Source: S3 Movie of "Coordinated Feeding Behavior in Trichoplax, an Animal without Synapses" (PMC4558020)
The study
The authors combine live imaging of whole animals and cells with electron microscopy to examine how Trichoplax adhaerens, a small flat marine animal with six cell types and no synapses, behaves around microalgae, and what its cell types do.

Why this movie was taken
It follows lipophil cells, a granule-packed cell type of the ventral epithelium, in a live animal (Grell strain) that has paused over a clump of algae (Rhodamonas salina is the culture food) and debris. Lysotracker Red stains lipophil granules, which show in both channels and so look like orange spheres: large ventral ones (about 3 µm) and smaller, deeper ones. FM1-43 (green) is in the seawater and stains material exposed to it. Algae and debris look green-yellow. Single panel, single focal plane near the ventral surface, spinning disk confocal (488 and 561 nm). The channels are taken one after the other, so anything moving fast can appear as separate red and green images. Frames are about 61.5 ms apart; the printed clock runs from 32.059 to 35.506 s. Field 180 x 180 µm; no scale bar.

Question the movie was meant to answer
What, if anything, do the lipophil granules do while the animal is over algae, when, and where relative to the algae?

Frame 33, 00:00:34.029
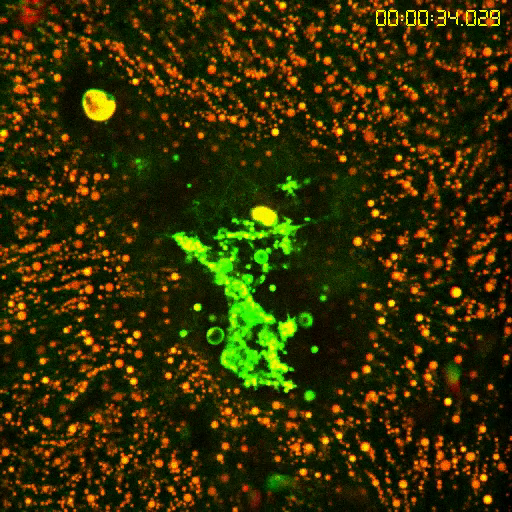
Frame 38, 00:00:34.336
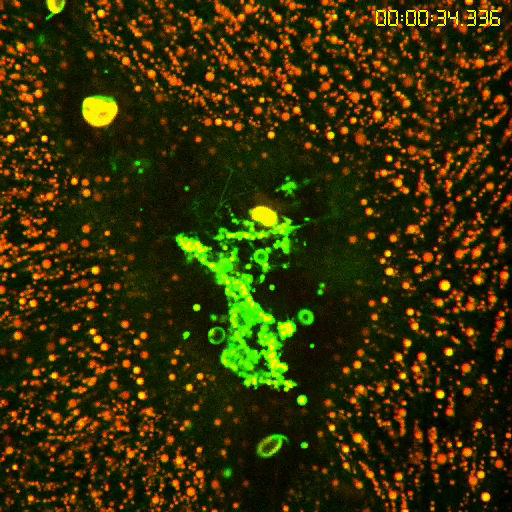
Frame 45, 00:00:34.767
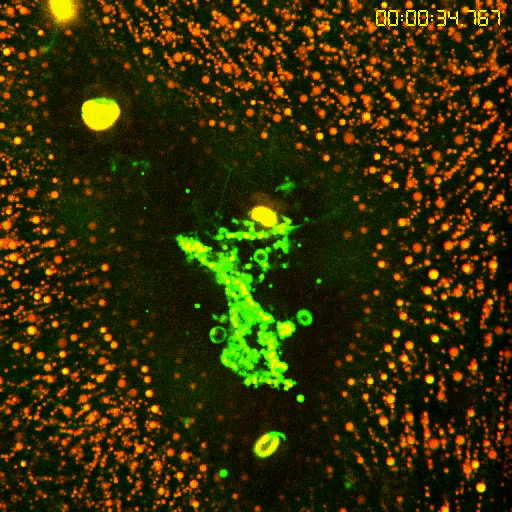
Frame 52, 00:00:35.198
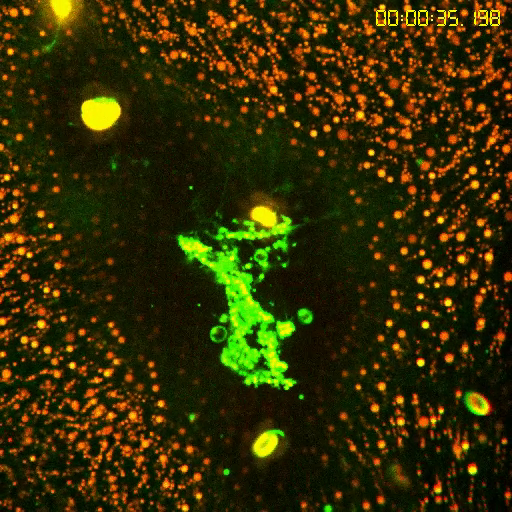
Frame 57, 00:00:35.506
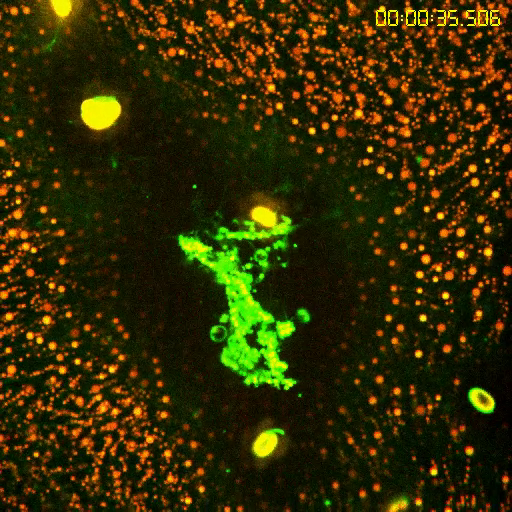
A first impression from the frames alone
Thin straight FM1-43 threads appear after the burst and were not explained in the notes. Seen: faint, nearly straight lines many µm long radiate from the upper debris, and one projects sideways past the nearer alga; they are evident by frames 33-38, persist, and are not apparent before the jolt. Established: cryptophytes fire ejectisomes, which unroll into long thin ribbons. Inference: these could be discharged ejectisomes, which would support ejectisome firing as the source of the jolt and suggest a prey defence that might itself trigger secretion. Mucus strands, shed flagella, or secreted lipid drawn into threads are alternatives.

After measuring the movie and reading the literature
Fine straight threads appear where two algae jumped
At one of two places where algae jumped away under a feeding Trichoplax, thin straight threads 10-14 micrometres long came into view about half a second later; they may be the coiled ribbons that such algae fire when disturbed, but strands of the animal's mucus cannot be excluded.

What these threads are cannot be settled from this movie: no EM, no mucus stain, no z-stack, and no FM1-43 control on algae alone exists.

When Trichoplax feeds, cells of its lower surface expel granules that burst the algae beneath. Here two algae leave their site by frame 22. Up to half a second later, fine straight lines stand beside it. The first reader asked whether these are real and whether they are the algae's own weapons.

The lines are real, in one event. Two are clear, 14.1 and 9.8 um long, and a third is faint. The longest scores at the blank level before the jump (4.3) and 20-26 in frames 35-43, and an artificial line of like brightness added to early frames is recovered. So 1 of 3 threads is shown to have been absent from the plane or unstained earlier; granules hid the sites of the others. The 'sideways thread' is a tapering spur of debris. A second site that an alga vacated shows none, so the count is 1 of 2.

Their identity is open. For ejectisomes: they are straight, start about 8 um from where the algae sat, and seem to have bent tips. The tip of the longest brightens with it (r 0.75) and not with the thread it lines up with (r -0.05). The algae first move down-left and both threads point to the up-right side, but only one matches the recoil line closely (7 degrees; the other is 39 degrees off). The source paper already credits jumps to the ejectosome, 'probably'; Figs 3 and 4 show no threads.

Against: the lines come up over frames 27-36, whereas firing takes milliseconds. Debris and the green background brighten earlier in the same period, and the two clear threads rise together (r 0.89), as a change of focus or staining would give, although debris itself follows the longest thread poorly (r 0.22). Mucous strands holding algal remains are known beneath feeding animals (PMC6737977). S4 shows only short spikes but could not have revealed threads this faint.

I put ejectisomes at about 45% and mucus at about 37%. Seen: threads beside one jump site after the jump. Untested: what they are, what made them appear, and whether firing starts secretion, since granules above the algae are out of focus and the order rests on one or two frames. No paper I opened describes them. It is a small unreported detail, useful mainly as a reason to stain disturbed Rhodomonas alone with FM1-43.

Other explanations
1. Mucus strands of the animal, newly stained, stretched or brought into the plane as the epithelium withdrew; about 37%. FOR: PMC6737977 shows mucous strands with algal remnants entangled in them beneath feeding Trichoplax; threads join like a net; slow appearance fits. AGAINST: straightness, even width, bent ends; not seen over the dark zone earlier, though unstained or out-of-plane strands would also be unseen.
2. Threads of any identity already there but unstained or out of focus until frame 27 or later (rival to 'appear', not to identity); about 45%. FOR: debris rises from about 72 to 127-134 and zone green from 13 to about 41; a static ring in the debris stays in place and becomes brighter and thicker; the paper says the ventral surface moves away from the glass after secretion. AGAINST: t1 follows debris brightness poorly in frames 31-57 (r 0.22), peaking later, and leaves no trace in 21 earlier frames.
3. Flagella, attached or shed; about 9%. AGAINST: the one clear FM1-43-stained tail on another alga is thick, curved and bright.
4. Lipophil secretion drawn into threads; about 8%. AGAINST: discharged granules make round, dispersing green clouds (Fig 3).
5. Image artefact; about 1%.
(Identity readings 1, 3, 4, 5 and the best explanation sum to 100%.)

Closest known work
Nearest: PMC4558020 (source, opened): jumps attributed to the ejectosome; threads not shown or mentioned. PMC6737977 (opened at keyword passages): mucous strands with entangled algal remnants under feeding Trichoplax, from WGA staining of fixed animals and trails. Left as new: only the live appearance of straight threads beside one jump site; if they are mucus, little is new.
PMC3583457 (opened at keyword passages): cryptomonad trichocyst ribbons, probably defensive, resemble Reb proteins (cites Yamagishi et al. 2012, not opened). Same candidate organelle; no placozoan, no live discharge.
PMC12432292, PMC2741603 (opened at keyword passages): ejectisomes in goniomonads and katablepharids; no discharge length found.
PMC12013895, PMC5612019, PMC8864292, PMC6260743, PMC13689365 (keyword passages): nothing found on algal ejectisomes in placozoan feeding.
PMC12811490 (abstract opening only, not opened): protrichocyst defence in a ciliate.
No paper imaging ejectisome discharge under a placozoan turned up in 10 searches of the open part of PMC.

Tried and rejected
Ring-radius fit for refocusing against restaining failed (locked on debris); a check shows the ring by eye only. Automated granule losses (288 of 634) are inflated by tissue movement and the five at frame 22 lie on the algae's footprint. New red blobs in frame 22: 211 against 148-188 earlier, not usable. The large-window line filter before the jump (20.7) is contaminated by alga edges. S4 vacated-site count (166) mostly picked up small granule-sized regions and is discarded. The tighter recoil statement of my first draft (threads bracketing an assumed 45 degrees) is withdrawn: from the measured centroids the deviations are -7 and +39 degrees.

